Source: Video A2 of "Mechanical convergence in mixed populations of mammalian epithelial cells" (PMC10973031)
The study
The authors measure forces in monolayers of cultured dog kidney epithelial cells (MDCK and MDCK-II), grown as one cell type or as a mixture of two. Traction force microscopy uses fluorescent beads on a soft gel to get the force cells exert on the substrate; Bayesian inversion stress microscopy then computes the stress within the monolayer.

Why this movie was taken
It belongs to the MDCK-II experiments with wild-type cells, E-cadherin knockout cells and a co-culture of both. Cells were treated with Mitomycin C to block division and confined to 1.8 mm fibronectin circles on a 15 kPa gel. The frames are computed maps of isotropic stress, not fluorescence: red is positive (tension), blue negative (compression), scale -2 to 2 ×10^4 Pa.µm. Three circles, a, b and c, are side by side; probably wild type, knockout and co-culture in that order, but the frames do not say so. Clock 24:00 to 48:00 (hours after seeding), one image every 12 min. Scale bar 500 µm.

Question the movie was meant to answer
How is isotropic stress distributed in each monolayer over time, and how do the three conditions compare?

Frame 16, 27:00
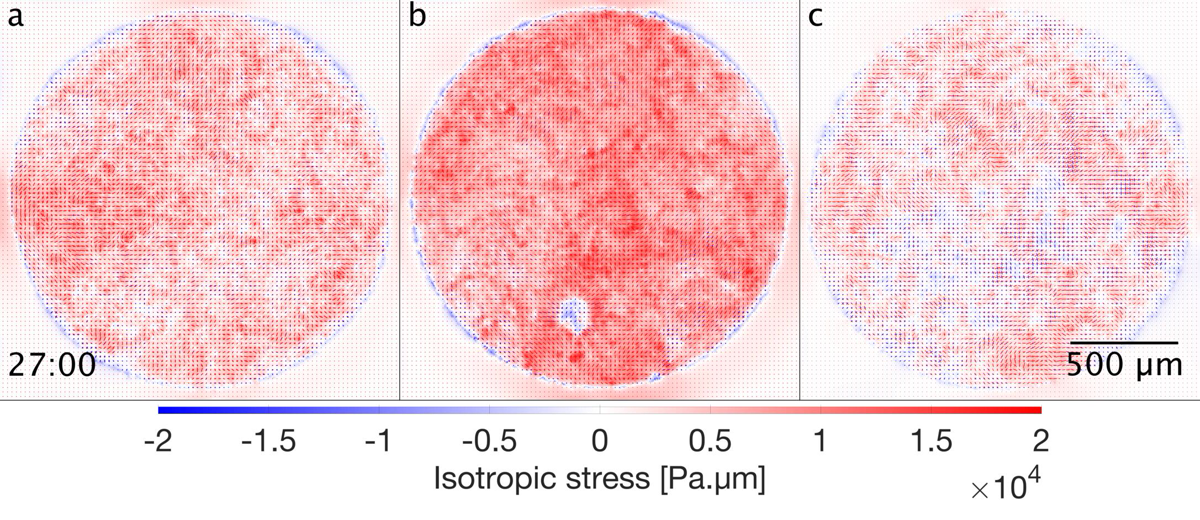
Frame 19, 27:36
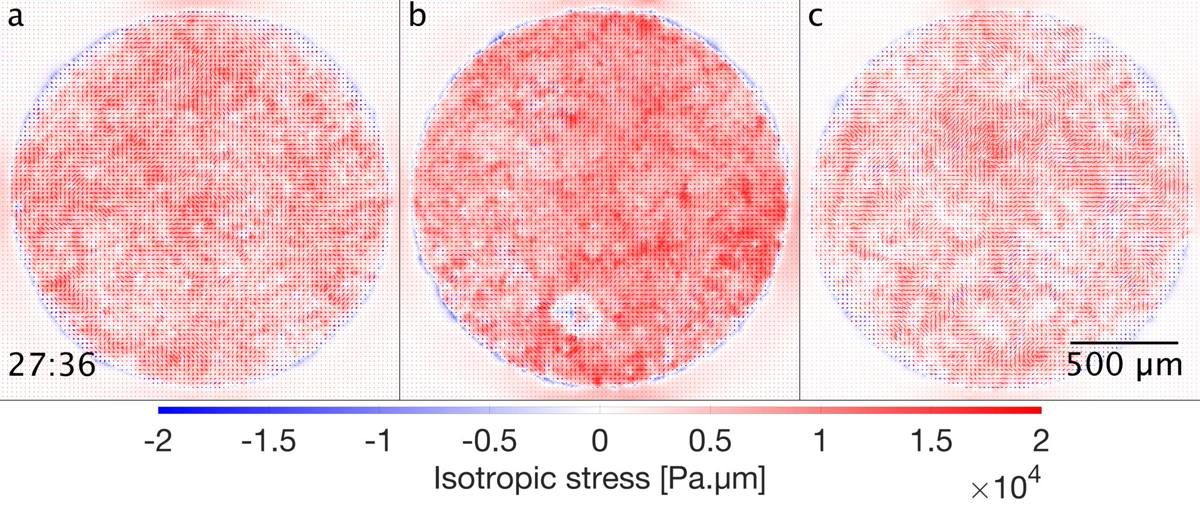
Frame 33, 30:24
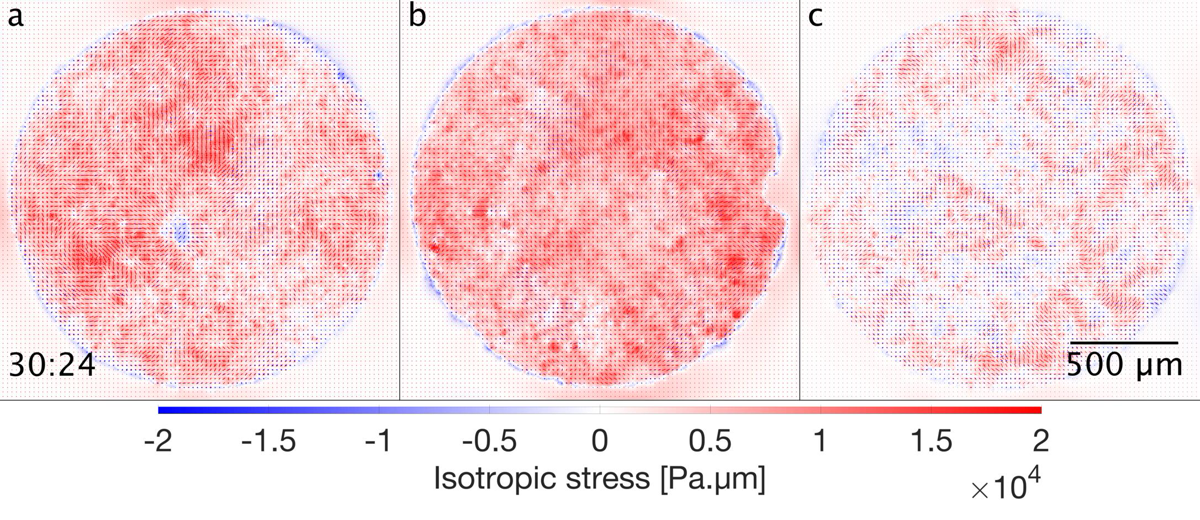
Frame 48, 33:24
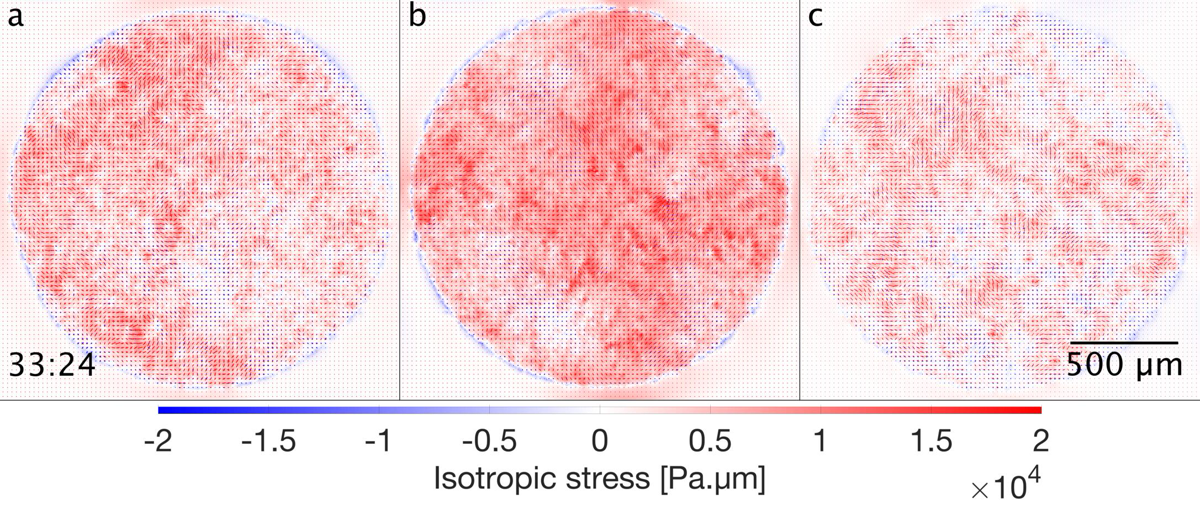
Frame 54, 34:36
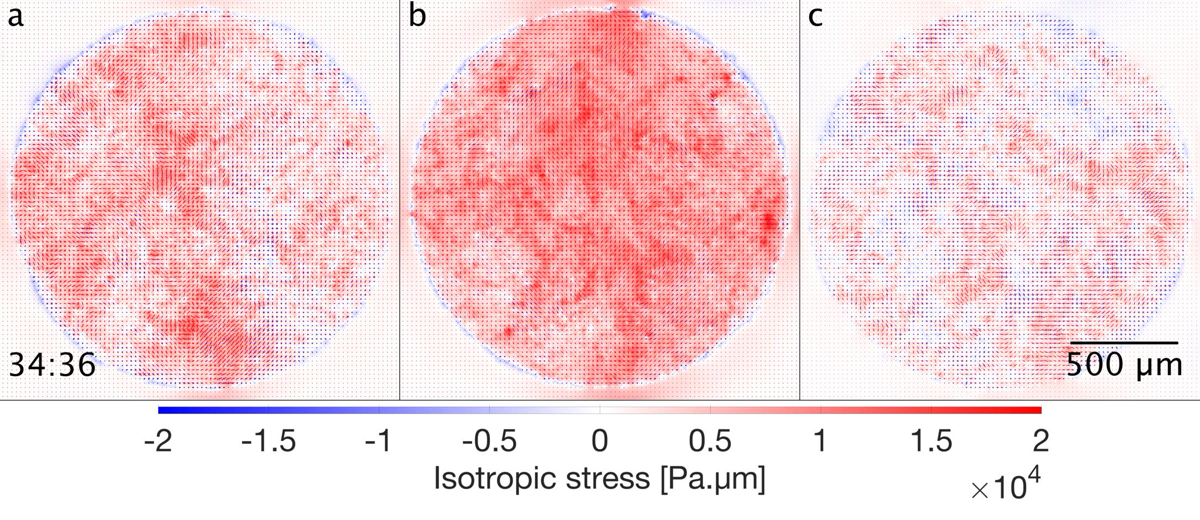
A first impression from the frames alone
One site fails three times, and each failure is more compressive than the last. Seen: the patches starting at 27:00, 40:12 and 47:36 are centred on the same place to within a few tens of micrometres. The first is mostly near zero with a little compression, the second is mottled compression, and the third is a nearly filled, strongly compressive disc. Each expands fast and then slows, and the first two reload or begin to reload before the next. The notes record the recurrence but not the escalation in strength. Inference: a dome that fills, leaks, re-attaches and refills would give such cycles, with re-adhesion weaker each time. If fluid pressure pushes the gel down and outward on a layer of finite thickness, the beads move outward, and a flat-sheet inversion would read this as compression. The compression could then be a pressure signal and not squeezed cells. A fixed gel or bead defect that worsens is the main rival.

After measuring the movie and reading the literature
One spot loses tension three times, equally
In one circle of cells, the same small spot abruptly lost its calculated tension three times in 21 hours; each time it ended more negative, but the sudden drop was no larger, so the apparent escalation comes from a lower starting level.

What cannot be shown comes first: there is no phase, bead, height or traction image of this circle, so the cause of the patches is untested, and this is one site in one knockout circle.

The observation holds. In circle b, the E-cadherin knockout, a spot about 550 µm below centre abruptly loses calculated tension at 27:00, 40:12 and 47:24. Centres agree within about 15 µm, or 40 µm with a looser threshold. The drops far exceed those at 600 random places. End levels are -0.8, -2.8 and -6.7 kPa.µm, as the first reader said.

The escalation, however, is not in the event. Levels beforehand were 9.0, 6.2 and 1.6, and the drops -9.7, -9.0 and -8.3. Across 16 choices of disc and window the third is 0.81-1.05 of the first. The third ends lowest because it starts lowest: the second patch had barely reloaded, and the whole sheet was losing tension. Against this, the third stands out more from its surroundings (-11.3 against about -8), though it already stood 3.0 below them. Events 2 and 3 spread further than event 1, but do not differ clearly from each other.

Knockout cells in the paper move about 1.1 µm/min (Fig. 6), so cells should travel far between events while the spot stays put. That points to the substrate: a poorly adhesive place where the sheet loses hold, or a flaw in the gel. This is inference, since speed was not measured here.

The idea that dome pressure is misread as compression was tested in a layer model. The sign is right, but 100 Pa gives at most 0.5-2.1 kPa.µm; at least about 300 Pa is needed, with gel thickness unknown. A plain hole is not well supported either: fine texture persists inside, and a hole should read near zero.

Circle a shows six one-off drops, none recurring at a shared place; circle c shows none. One circle each allows no genotype claim, and drop sizes in a vary widely. The other movies cannot test it.

The paper uses this movie for sheet averages; I found no mention of patches in what I read. Fluctuating domes (PMC10690596) and spontaneous holes (PMC13469578) are known. What remains is a recurring place whose drop does not grow. Bead correlation and phase images at the three times would settle it.

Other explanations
Exclusive shares with the 0.40 above.
1. Gel or bead flaw, or gel lifting from glass: 0.25. FOR: fixed place despite moving cells; texture persists. AGAINST: full reload after event 1; six non-recurring drops in a. Deciding test (bead correlation) cannot be run.
2. Fluid dome with pressure misread as compression: 0.20. FOR: round, recurring, correct sign in a layer model. AGAINST: 100 Pa under a 100 µm disc on a 20-200 µm layer gives at most 0.5-2.1 kPa.µm; 6.7 needs at least about 300 Pa. Gel thickness and pressure are unknown. Falling re-adhesion has some support only in the poorer recovery after event 2.
3. Truly squeezed attached cells: 0.10. AGAINST: sudden onset and sharp disc. Flat attached cells were not ruled out.
4. Focus, stitching or processing fault: 0.05. Frame differences show no repeats; the random-site null is far smaller; a tile fault should not spread as a disc (inference).

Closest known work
Nearest opened: PMC10690596 (by keyword), MDCK domes by AFM. Same: fluid lifts a sheet, domes swell and shrink slowly. Differs: no planar stress map, no counted recurrence at one site, no drop size. It cites Latorre 2018 for dome traction, which I did not open.
PMC13469578 (opened by keyword): model of spontaneous holes in MDCK sheets on soft substrates, which close or persist. Same: abrupt local opening. Differs: no repeated place or stress drop.
PMC9050750 (not opened): kidney cells pump to the basal side. PMC8248623 (not opened): stress software.
Left as new: only the threefold recurrence at one place with no increase in drop, n = 1 site. Nine searches did not return it; key dome papers outside the open collection were not reached.

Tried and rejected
Stronger failure each time: drop not larger in the third event. Monotonic area growth: withdrawn, as 2 and 3 overlap once aligned to onset. A common drop size across circles: withdrawn; sheet a ranges from -6.3 to -13.6 kPa.µm by disc and frame. Pressure alone at 100 Pa: too weak. Traction-free interior: not supported. Common build-up before events: contrast slightly positive before 1 and 2, negative before 3. Chance overlap of positions: rejected for uniform placement.

